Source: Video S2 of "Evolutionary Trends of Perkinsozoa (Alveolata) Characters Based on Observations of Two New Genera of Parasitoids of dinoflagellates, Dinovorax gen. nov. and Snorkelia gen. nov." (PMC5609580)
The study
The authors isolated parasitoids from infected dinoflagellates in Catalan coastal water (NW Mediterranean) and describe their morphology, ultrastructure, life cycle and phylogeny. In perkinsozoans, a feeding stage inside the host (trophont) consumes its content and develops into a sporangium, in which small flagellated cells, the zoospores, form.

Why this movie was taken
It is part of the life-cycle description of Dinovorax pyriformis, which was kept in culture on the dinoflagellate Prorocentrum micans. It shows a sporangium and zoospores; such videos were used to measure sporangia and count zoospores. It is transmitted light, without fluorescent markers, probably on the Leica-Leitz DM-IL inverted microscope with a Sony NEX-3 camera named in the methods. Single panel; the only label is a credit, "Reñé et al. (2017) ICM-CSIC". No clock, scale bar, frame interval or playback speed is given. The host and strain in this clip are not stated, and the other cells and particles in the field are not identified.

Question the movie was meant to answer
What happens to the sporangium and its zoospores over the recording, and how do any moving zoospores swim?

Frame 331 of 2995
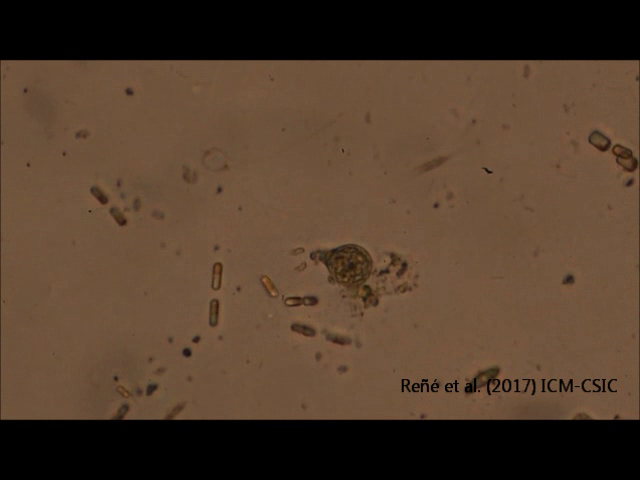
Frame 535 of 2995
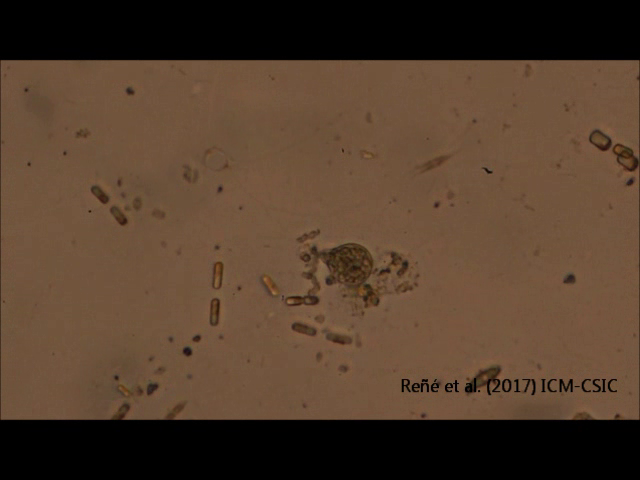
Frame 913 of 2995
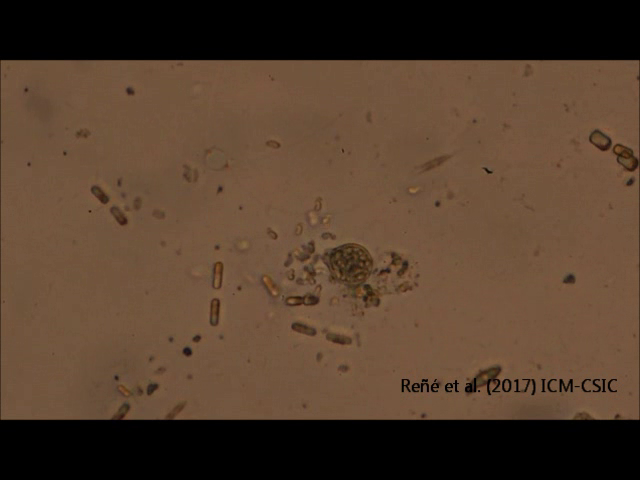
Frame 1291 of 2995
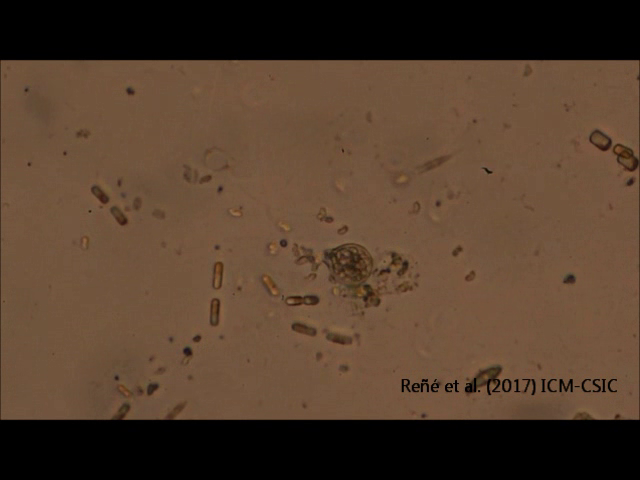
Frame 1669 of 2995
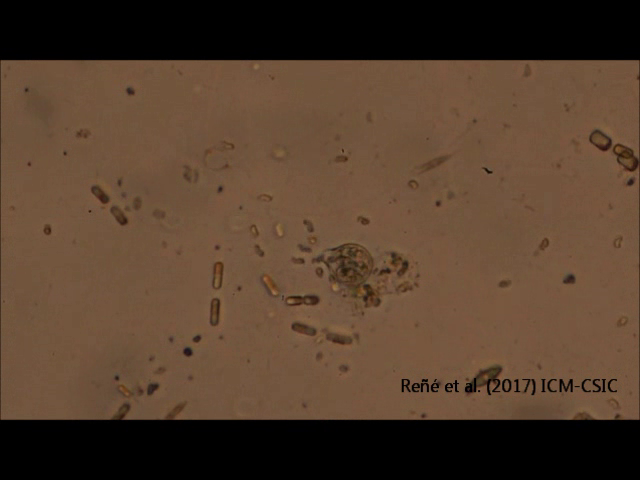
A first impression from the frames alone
Exit rate stays nearly constant while the lumen empties, then falls at low cell number. Seen, from the notes' counts: about one exit per 35 frames early, one per about 40 frames from 1669 to 1999, about nine exits from 1999 to 2311, then four from 2311 to 2689. The brood falls strongly before the rate does. Inference: the neck limits the rate while cells queue, and arrival at the opening limits it when few remain. Increasing motility inside could offset falling number, giving the same plateau. If the rate also held in the uncounted middle, the brood was very roughly 60 cells; that is an extrapolation.

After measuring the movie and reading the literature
Zoospores leave steadily while their sporangium empties
In one filmed sporangium, parasite swarmers left through a single narrow neck at a roughly steady pace while the number inside fell about fivefold (some 65-70 exits); the next seven came out more slowly, and the last three or four were still inside when the film ended.

The first reader saw zoospores leave this sporangium at a nearly constant rate as it emptied, slowing only near the end. The middle had not been counted. I counted it, in the one sporangium that can be tested.

Early on, released cells stay in view, so they can be counted outside: 3-4 at frame 331, 22-25 at 911. Later, each exit is a slanting line in a kymograph across the neck, counted automatically and by eye. About 65-70 cells leave between 331 and 2155 at 2.4-4.8 per 100 frames, while the number inside falls from about 75 to 14. Seven more leave after 2155 and none after 2640, although 3-4 cells still swim inside. Direct lumen counts agree roughly with the back-count where cells can be told apart. Over the plateau a constant rate fits much better than one proportional to number. The final fall alone cannot be told from proportionality.

The cause is less secure, and several measurements speak against each simple story. A neck queue fits the early part, when the mouth is always occupied. But from 1669 it is empty a third of the time, and cells clear the lips about three times faster, while the rate stays the same. Rising motility making up for falling number is tempting, because lumen motion quickens strongly until about 1300. Yet it stops rising there while exits per cell keep rising, and a number-times-motion model fits the plateau worse than a constant. The most I can say is that release is capped at or near the exit while cells are crowded. What sets the cap is untested; it would need sporangia with other neck widths and brood sizes.

The end is also open. After 2640, cells come to the inside of the neck about six times and none of the six visits ends in an exit, so reaching the neck is not the whole limit. A bright particle creeps up the outer neck wall to the lip and the mouth changes appearance in the same period, but some cells turned back earlier, and four cells are too few to decide. Drift and focus are stable.

The other movie, one image per two hours, cannot test this. The source paper gives total zoospores per sporangium, 50-80, and stills, but no release time course in what I read and viewed. Fish leaving through a small door show the same curve, constant except for the last few. This is a new case of a known kind, from one sporangium.

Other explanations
1) Maturation clock (cells become ready one after another): for, early cells barely move and lumen motion rises; against, after 1300 motion is uniformly fast yet the rate holds. Readiness not measurable here. 0.2.
2) Rising motility x falling number, the reader's second idea: for, motion and passage speed rise, and over all bins it beats proportional (-94/-112 against -88/-101); against, it loses to constant over the plateau and to saturation overall. 0.2.
3) Exit proportional to number throughout: against, exits per cell rise four- to sevenfold and AIC is worse by 15-21 over 331-2155. Not excluded for 1291 onward taken alone, where it lies within 1-2 units of saturation, or level with it if the last bin is kept. 0.05.
4) Counting artefact from 5-frame sampling and crowding: would flatten high rates; against, early outside counts do not use the neck. 0.05.
LATE HALT, separately: few cells; failed passage; partial blockage (a bright particle moves up the outer lower neck wall, y 121 to 104 px, and the mouth looks changed from about 2640); unfit last cells. Cells also turned back at about 2211-2216, before the mouth changed. With 4 cells a gap of this length is not strong evidence; undecided.

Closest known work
Nearest opened: PMC10359245: fish forced through an opening leave at a constant rate 'except for the few last fish', while density before the door falls in the second half. Same curve; differs in organism, scale, driving, and repeats (11-17 runs per door against one sporangium here). It cites Al Alam et al. 2022 on microalgae at a bottleneck, closer in kind, which I could not open. PMC7398310 (opened): Perkinsus olseni, about 100 zoospores released through the discharge opening, no kinetics in passages read. PMC8375308 (opened) and PMC8667275 (opened): other perkinsozoans, no exit rates in passages read. PMC9262925, PMC6002477: abstracts only, active particles through bottlenecks. Left as new: an exit-by-exit count for one perkinsozoan sporangium.

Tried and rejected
Lumen brightness as cell counter: flat until about 700, saturated by overlap. Arc detector before about 900: undercounts in the crowd. Passage speed before 900: correlation too weak or lag implausible. Neck occupancy after 2155: baseline changes and differs between radii. Visit counter before 2640: visits merge, so the return fraction then is unknown. My first conclusion, that motility compensation is needed, dropped after refitting the plateau alone. Drift and focus excluded for the late halt.

